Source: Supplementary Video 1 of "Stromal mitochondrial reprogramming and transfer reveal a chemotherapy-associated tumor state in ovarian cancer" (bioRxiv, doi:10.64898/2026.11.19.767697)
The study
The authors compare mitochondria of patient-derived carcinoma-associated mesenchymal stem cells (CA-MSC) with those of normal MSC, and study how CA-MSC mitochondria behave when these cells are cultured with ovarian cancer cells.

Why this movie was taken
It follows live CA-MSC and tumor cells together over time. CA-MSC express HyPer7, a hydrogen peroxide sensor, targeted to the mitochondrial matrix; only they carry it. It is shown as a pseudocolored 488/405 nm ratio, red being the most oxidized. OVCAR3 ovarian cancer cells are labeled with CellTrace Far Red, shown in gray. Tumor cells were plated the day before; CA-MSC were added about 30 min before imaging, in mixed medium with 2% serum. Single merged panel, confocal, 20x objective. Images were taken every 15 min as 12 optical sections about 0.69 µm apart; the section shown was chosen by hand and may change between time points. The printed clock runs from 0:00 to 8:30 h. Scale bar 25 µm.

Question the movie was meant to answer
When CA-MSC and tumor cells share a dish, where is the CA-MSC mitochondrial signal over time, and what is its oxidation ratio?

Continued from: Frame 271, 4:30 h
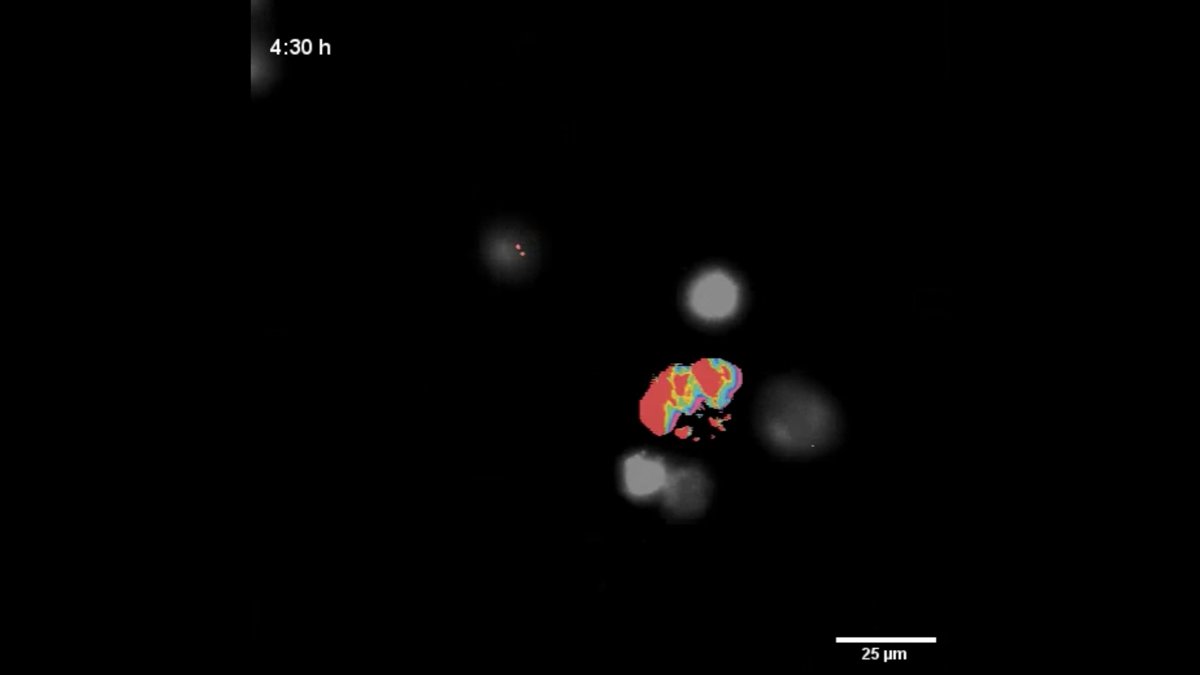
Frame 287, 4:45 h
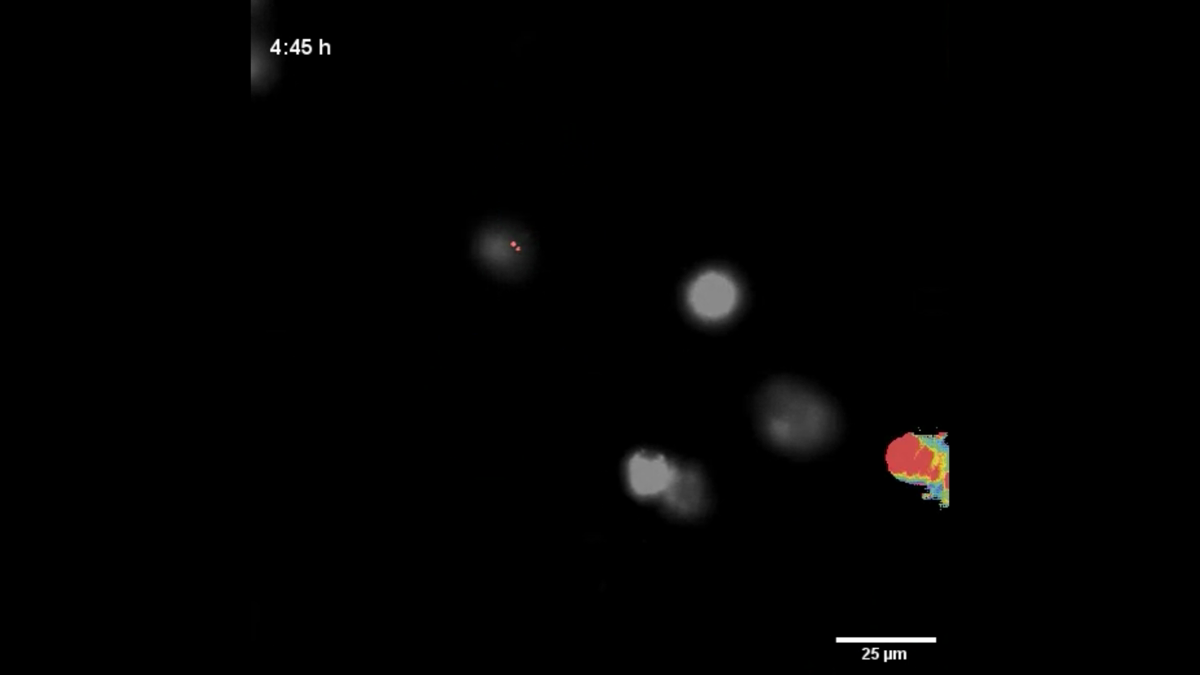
The two HyPer7 specks now move with the faint tumor cell, the best sign so far that they are physically associated with it. The cell shifts about 1.5 µm and both specks shift by a similar amount in roughly the same direction, keeping their place within its outline and staying at the oxidized end. Loose particles would probably have drifted off, as those at 4:15 seem to have done. Material stuck to the surface would travel the same way, however, so uptake remains unproven, and high oxidation fits shed, damaged mitochondria as well as stressed, transferred ones.

The lobed CA-MSC body leaves the touching tumor pair, with no HyPer7 left on those cells. A partly visible body now lies about 60 µm away at the field edge; if it is the same one, about 4 µm/min again means drift. Its rounded lobe is highly oxidized, with lower ratios toward the cut edge.

The brighter cell of the pair regains a ragged margin, probably renewed blebbing or ruffling.

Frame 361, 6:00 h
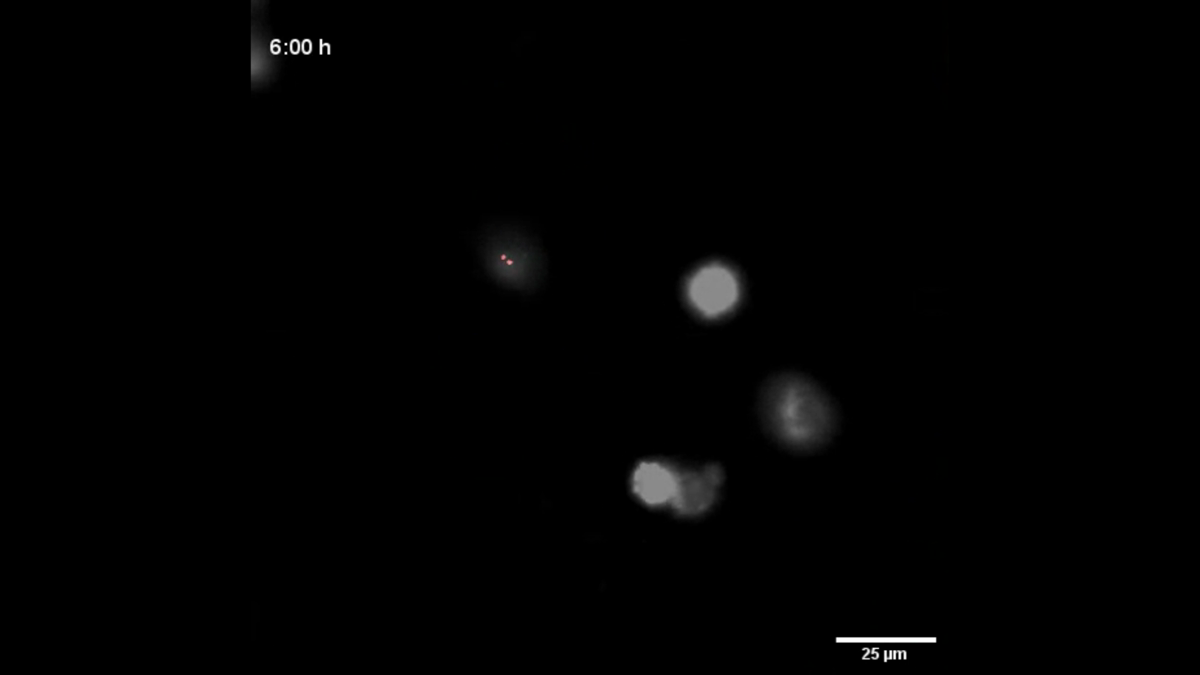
The two HyPer7 specks stay with the faint tumor cell for another 75 minutes, making a chance overlap with drifting debris less likely. They remain paired about 2 µm apart, at the oxidized end and 5 µm or more inside the cell's dim margin, but cross roughly 4 µm from one side of the cell's center to the other, mostly between 5:15 and 5:45. All cells shift together by about 3 µm at 5:15 and return, but this crossing is measured against the cell itself, so field movement does not produce it. Transport inside the cell, sliding on its surface, or slow rolling of a cell with attached specks could each do this. Uptake stays unproven, especially because the specks are sharp while the cell fades further.

The CA-MSC body lingers at the field edge, still highly oxidized, and is gone by 5:45, leaving the specks as the only HyPer7 signal.

In the touching pair, the dimmer tumor cell develops a side bud about 5 µm wide by 6:00, probably a bleb, while its partner's scalloped margin keeps changing.

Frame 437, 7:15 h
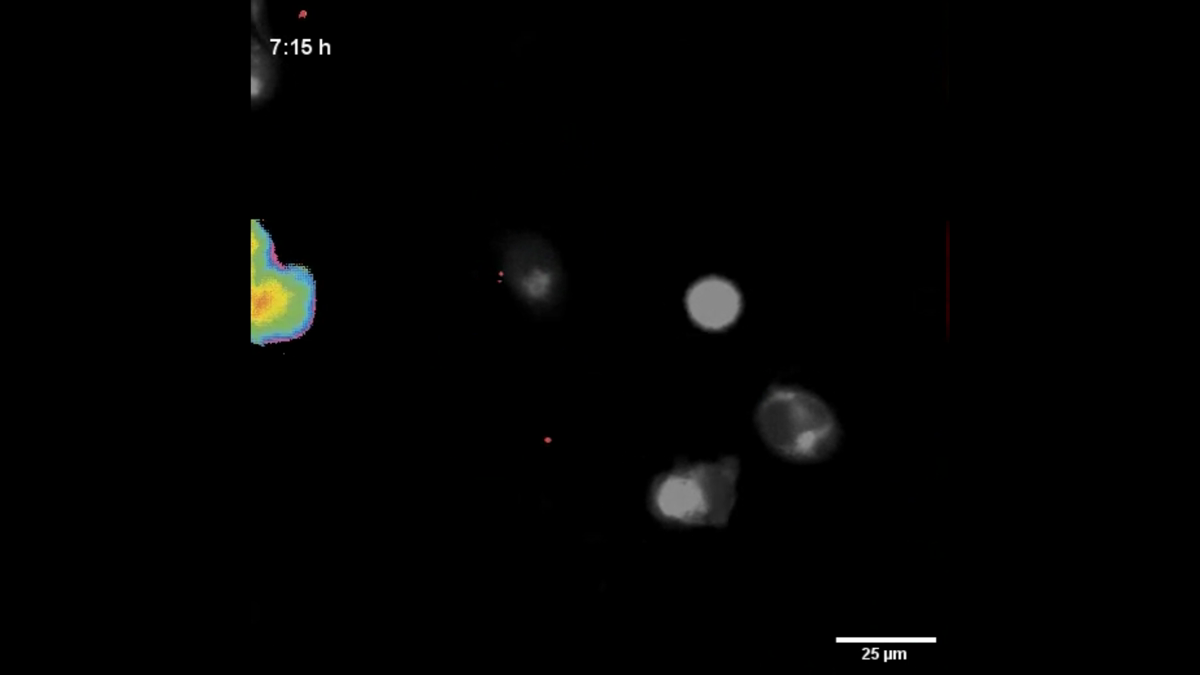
The two HyPer7 specks move from the faint tumor cell's middle to its edge without clearly separating from it. They leave the central region by 6:30, reach the border by 6:45 and lie on it, within about 1 µm either way, at 7:00 and 7:15, about 8 µm from the cell's center, still paired and highly oxidized. At 7:00 they fall just outside the brighter outline, but weak CellTrace signal still reaches them. The bright part of the cell also shifts the opposite way, which widens the gap. Material stuck to the cell's surface or the dish would explain this, as would internal transport into a thin, dim edge; secretion is a further possibility. The move therefore neither establishes nor excludes internalization.

Another speck touches the larger tumor cell's edge at 6:30–6:45, then disappears. Further loose specks follow, suggesting shed or damaged CA-MSC material in the medium.

By 7:15 a lobed CA-MSC body, probably drifting, enters at the field edge. Its matrix is mostly mid-ratio, falling outward, so it may be less oxidized than earlier bodies, though blur or autofluorescence could contribute.

Several tumor cells reveal internal detail together at 7:00, favoring a changed section over remodeling. The touching pair now overlaps more, possibly stacked.

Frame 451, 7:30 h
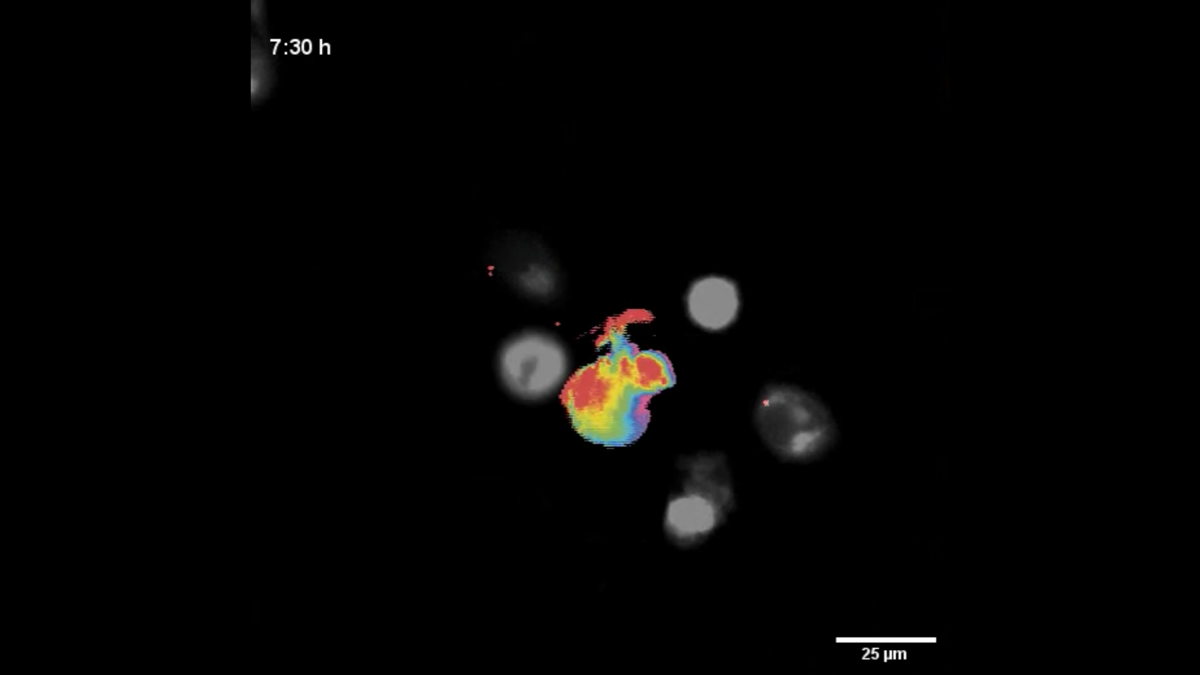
A lobed CA-MSC body, about 30 µm across, now lies among the tumor cells, probably carried in rather than crawling: if it is the one at the field edge at 7:15, it covered roughly 90 µm in 15 minutes. Two lobes and a thin curved strand read at the oxidized end, so the lower oxidation I suggested at 7:15 may not describe the whole body. The opposite side falls to low ratios, but streaked edges again favor motion. The strand could be mitochondria in a protrusion, a torn fragment or motion smear; it reaches no tumor cell.

A newly arrived tumor cell touches or nearly touches this body without internal HyPer7; its dark notch may be a vacuole or fold. The larger tumor cell carries an oxidized speck again, about 2 µm inside its outline and within 2 µm of where one touched it at 6:45, so this may be the same material back in the section; adhesion to the surface remains as likely as uptake. The paired specks stay at the faint cell's dim margin, farther from its bright center. A single new speck lies 4–5 µm off that cell's other side. The touching pair pivots sharply, now overlapping less.

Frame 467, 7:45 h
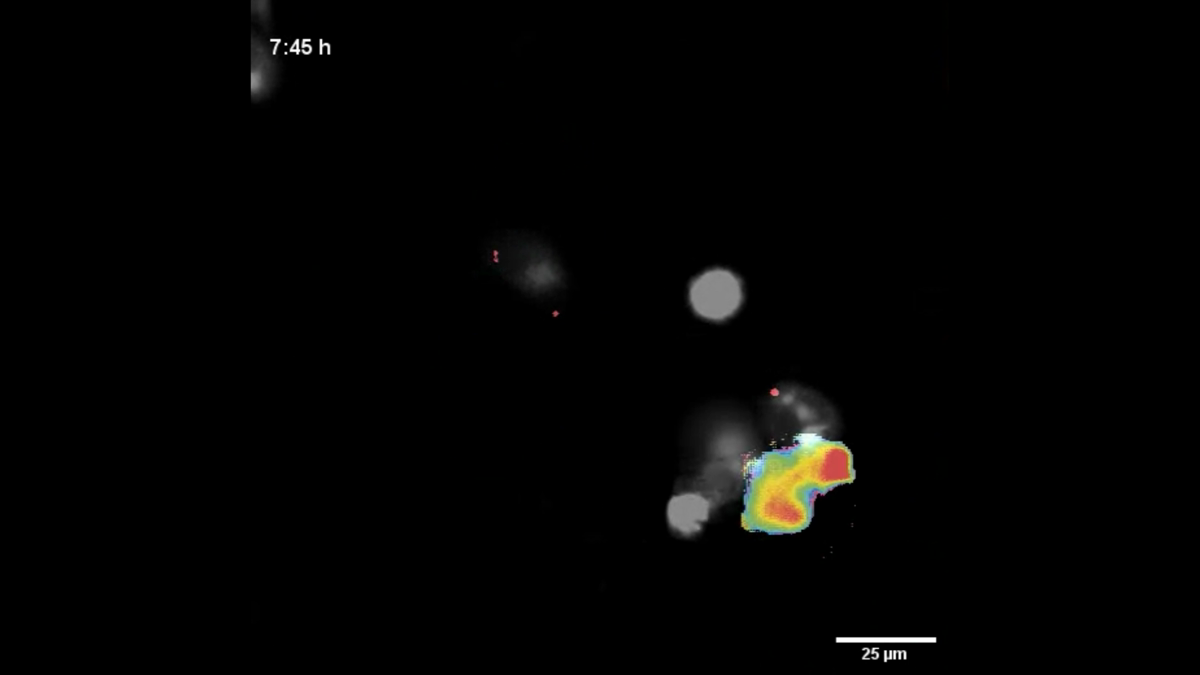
The lobed CA-MSC body is still loose, and it may now be travelling with a tumor cell. The body lies about 50 µm from its last position, roughly 3 µm/min, and the notched tumor cell beside it is gone while a blurred one appears at the body's new flank. If they are the same cell, the two moved almost equally, which fits weak adhesion or a shared current.

The body's margin now overlaps the CellTrace of the larger tumor cell, probably by contact or stacking; this blended edge is not evidence of transfer. One lobe stays at the oxidized end, but most of the matrix reads mid-ratio. Partial reduction is possible, as are rotation or a different plane through the body. The curved strand is no longer visible, so it may have been torn off, folded in or left the section.

The speck I placed inside the larger tumor cell now sits at its border, favoring surface attachment. The paired specks move about 3 µm, mostly with a field-wide shift, so this says little about transport, but the faint cell's dim area now extends around them and they lie about 2–3 µm within it. They are thus still at this cell's periphery three hours after first overlapping it. The single speck stays close to the cell's other border, just outside.

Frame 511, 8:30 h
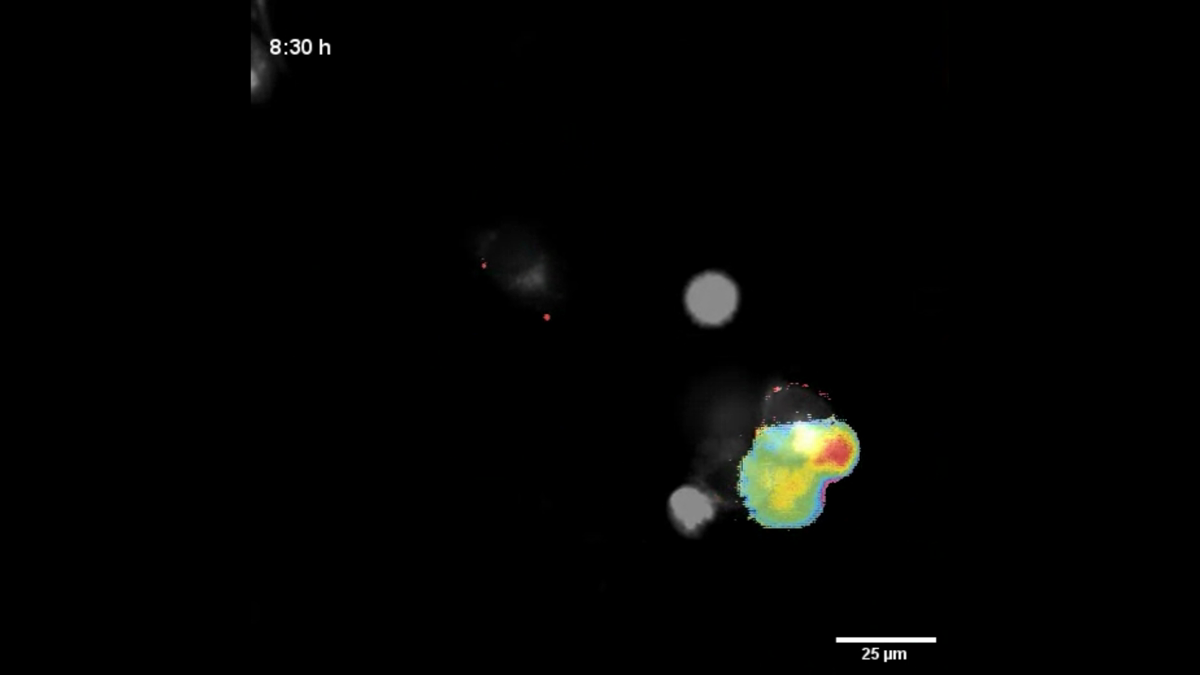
The lobed CA-MSC body stops travelling and stays against the larger tumor cell for 45 minutes, so contact or weak adhesion now holds it, although it still shows no clear stromal spreading. Between 8:00 and 8:15 its area grows by about a fifth, and one of its two higher-ratio lobes falls to mid-ratio and stays there at 8:30, while the other keeps an oxidized core. The matrix there may have become more reduced, but neighboring tumor cells dim in the same step, so a different section through the body is at least as likely for both changes.

Also at 8:15, thin oxidized traces line the larger tumor cell's far edge, and a short oxidized projection and a separate streak, each roughly 4–5 µm long, appear on the side facing the touching pair. By 8:30 they fade to fragments or nearly vanish. They could be mitochondria in fine CA-MSC processes reaching along these tumor cells, but unreliable ratios from weak edge signal could mimic this. The larger cell's visible interior contains no clear HyPer7.

On the faint tumor cell, the paired specks become one by 8:15, through merging or loss from the section, and it remains at the dim border. The single speck on the other side also keeps its place, just outside. HyPer7-positive material therefore stays associated with this cell to the end, but the movie does not establish uptake.

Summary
HyPer7 reports the balance between hydrogen peroxide and thiol-based reduction in the CA-MSC mitochondrial matrix, and any matrix signal within a CellTrace-labeled tumor cell would suggest CA-MSC origin. At 0:00 the section held compact tumor cells and one loose oxidized speck. CA-MSC bodies appeared from 0:30, probably by settling. One stayed beside a faint tumor cell from 0:45 to 4:15, pivoting and sliding without spreading, then probably detached and drifted by 4:30. A body with a low-ratio core appeared at 4:00–4:15. From 4:30 two oxidized specks lay within the faint cell's outline, moved with it at 4:45 while its neighbors held still, crossed its center by 6:00 and reached its dim border at 6:45, where they or one of them stayed until 8:30. A lobed body entered at 7:15 and stayed against the larger tumor cell from 7:45 to 8:30. Loose adhesion and drift explain most movements of the bodies; no CA-MSC clearly spread, and the rounded, lobed bodies may be clumps or damaged cells.

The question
The movie answers this partly. CA-MSC mitochondrial signal lies mainly in rounded bodies that are free or beside tumor cells (0:30–5:30, 7:15–8:30), with small specks in the medium or on tumor cells. The closest case for transfer is the speck pair left with the faint cell after more than three hours beside a CA-MSC. The authors' caption presents the movie as transfer of oxidized mitochondria. The sequence is compatible with that, and four hours of association argue against passing debris, but a single section through a blurred cell cannot separate uptake from material on its surface. Specks and most early body cores read at the oxidized end (1:15, 4:15, 6:00). Later bodies are more mixed, and the 8:30 body is mostly mid-ratio with one oxidized core. No consistent ratio change accompanies contact: beside the faint cell, the body's share at the top of the scale swings between about a third and three quarters, and motion, section changes and the saturated scale limit comparison.

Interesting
First, specks remain at the oxidized end while the large body at 8:30 is mostly mid-ratio. CA-MSC may shed oxidized, damaged mitochondria, as MSC under oxidative stress do toward macrophages (PMC4598952), or free fragments may oxidize after release. Confidence is low, since weak signal can distort ratios. Raw channels, peroxide and DTT calibration, and a membrane-potential dye would test this.

Second, one CA-MSC body keeps a low-ratio core about 12 µm wide inside oxidized lobes at 4:00 and 4:15; its nearly equal area at both times supports one drifting body. The core may be a reduced mitochondrial population or 405-excited autofluorescence from a dying cell. Confidence is moderate that the pattern is real, low about its cause. HyPer7-negative cells, a peroxide-insensitive HyPer7 mutant and a viability dye would separate these.

Third, the speck pair crosses the faint cell and settles at its dim margin, perhaps by surface transport, rolling of a cell carrying attached material, or transport of internalized material to the periphery. Confidence in the association is moderate, in its location low. Faster full z-stacks with a tumor membrane marker and quenching of external fluorescence could distinguish them.

